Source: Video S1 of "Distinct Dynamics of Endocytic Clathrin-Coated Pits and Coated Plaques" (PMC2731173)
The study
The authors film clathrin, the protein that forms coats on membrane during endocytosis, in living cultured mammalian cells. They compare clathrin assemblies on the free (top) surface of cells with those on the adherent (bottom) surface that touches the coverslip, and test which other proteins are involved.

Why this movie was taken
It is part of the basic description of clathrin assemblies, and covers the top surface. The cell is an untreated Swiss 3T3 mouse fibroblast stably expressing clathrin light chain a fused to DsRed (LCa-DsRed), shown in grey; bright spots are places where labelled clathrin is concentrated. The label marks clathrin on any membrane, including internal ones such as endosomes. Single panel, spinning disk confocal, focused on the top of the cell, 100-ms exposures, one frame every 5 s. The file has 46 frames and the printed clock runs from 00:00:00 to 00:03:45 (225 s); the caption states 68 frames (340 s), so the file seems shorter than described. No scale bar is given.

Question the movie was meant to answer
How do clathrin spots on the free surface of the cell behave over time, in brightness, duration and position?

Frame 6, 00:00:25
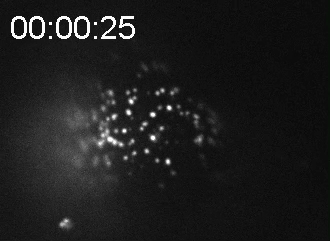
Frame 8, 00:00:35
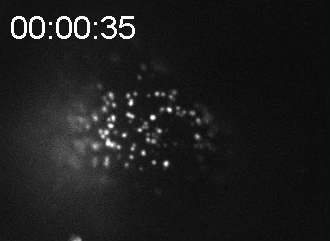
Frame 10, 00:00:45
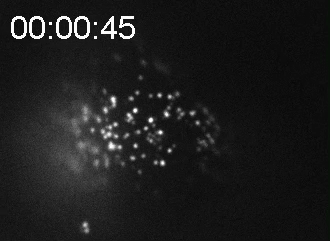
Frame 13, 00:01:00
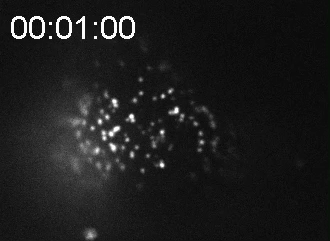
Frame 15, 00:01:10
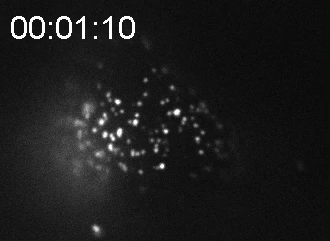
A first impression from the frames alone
A clathrin assembly breaks into several spots that stay together as a confined cluster for longer than a single pit cycle. Seen: the bright LCa-DsRed spot becomes irregular at 0:30 and is about four or five fainter spots at 0:35, with similar summed signal. It passes through a faint ring or arch at 0:50-0:55. A group of small dim spots then stays at about this site until at least 1:55, with members brightening, dimming and forming short rows (1:25, 1:45). Known: one endocytic coat should grow, bud and uncoat, not split into several lasting coats. Inference: the spots may share a carrier, such as an endosome bearing several flat clathrin patches, or sit in a confined membrane domain where pits keep forming. The lineage of individual spots across 80 s is uncertain.

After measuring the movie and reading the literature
Bright clathrin spot parts into two, cause open
In one event, a bright clathrin spot on top of a fibroblast parts into two beside dim patches that were already there; whether one coat split or two overlapping spots moved apart cannot be told.

What cannot be tested comes first: one clathrin label at 5-s intervals, with no membrane, AP2 or Hrs marker and no z-stack, cannot show whether one coat split. What follows is one event in one cell.

Clathrin coats usually grow, bud and dissolve as units. Here a compact spot near (152,137) stretches in frame 7 and in frame 8 is two bright spots beside dimmer pieces; an open ring or arch about 10 pixels wide follows in frames 11-12. Neighbours stay sharp. Signal is kept from frame 7 to 8 but falls by frame 9 (8289, 8352, 5953), and is clipped before.

The first reader's four or five fragments are mostly not fragments. Weak patches and haze lie beside the spot before the break, although that haze is high rather than unique among controls. The bright part gives two pieces, 2.8 and then 5.4 pixels apart.

Were these already two? Frames 1-3 fit two centres. But in frames 5-6 the image is a single spot, narrower than the median of 103 control spot-frames; an equal pair would have to lie within about 1.5-2 pixels. The early second component also fades before the split. Both facts favour a real separation. On the other side, chance overlap is not rare: pair density predicts about 4-7 pair-frames within 1.5 pixels in this movie, or 2-3 for brighter spots, perhaps an overestimate since close pairs are depleted. A split detector gave 5 hits in S1 and 6 in S2; reversed in time, 2 and 7. S2 is balanced, as chance predicts; S1 leans to splits but is too small.

The lasting cluster is weak. Crowding is ordinary in frames 8-12 and high only in frames 15-23, after further spots appear. Pair distances change slightly less inside than outside in four overlapping windows of 6-10 pairs.

The paper attributes some structures in this movie to endosomal coats and calls free-surface hot spots rare or absent. Figures 1, 2 and S4 do not show the event; S2 and S6 could not be displayed. Splitting of giant pits under tension, and of plaques, is published (PMC9532848).

I lean to overlap and separation (about 45%), with an endosomal carrier (25%) and true splitting (20%) both open. Only the separation is seen; its cause is inferred.

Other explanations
1. Shared endosome or vacuole with several coats (about 25%). For: haze from frame 1 and ring in frames 11-12; the S1 caption says some structures are coats on mobile endosomes. Against: ring gone by frame 14; members hardly move together more than neighbours do; later members reach ordinary brightness. No membrane marker.
2. One coat splitting on the plasma membrane (about 20%). For: a single diffraction-limited image in frames 5-6 that stretches, then parts with signal kept for one frame. Against: two centres in frames 1-3; only two bright pieces, the dim ones being there before; signal falls by frame 9.
3. Confined domain or hot spot where pits keep forming (about 5% for the break; likelier for frames 15-23). For: raised density then. Against: ordinary density at frames 8-12, members several pixels apart.
4. Focus or tilt bringing in other depths (about 5%). The cell moves and z is unknown; neighbours stay sharp in frame 8.

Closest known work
PMC9532848 (opened by keyword; nearest): giant clathrin pits under raised tension, and plaques, split into fragments internalised independently; splitting of bright puncta in squeezed cells coincides with an actin burst. Same: one bright clathrin object gives several. Differs: tension or embryo tissue, super-resolution, AP2 and actin; here one untreated free surface and one label. Left as new: at most one unproven candidate on an unperturbed free surface.
PMC2731173 (source, opened): endosomal coats, hot spots, overlap in S3; not this event.
PMC5511353 (opened by keyword): basal plaques are hubs where pits form.
PMC10868400 (abstract only): clathrin/ESCRT-0 microdomains on Drosophila endosomes.

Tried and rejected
Blur or bad frame: neighbours crisp in frame 8. Repeated frames: differences are all large. Signal conservation as proof of splitting: clipped, and lasts one frame. Co-movement as proof of a carrier: effect small, few dependent pairs. My own stronger claim, that fits show two spots throughout, is withdrawn: frames 5-6 fit a single spot. A nearby apparent break-up, (144,124), frames 7-8, starts from two overlapping spots in frame 5. A first S2 scan gave no output and was rewritten. Median track length is 3 frames, so lineages are weak.

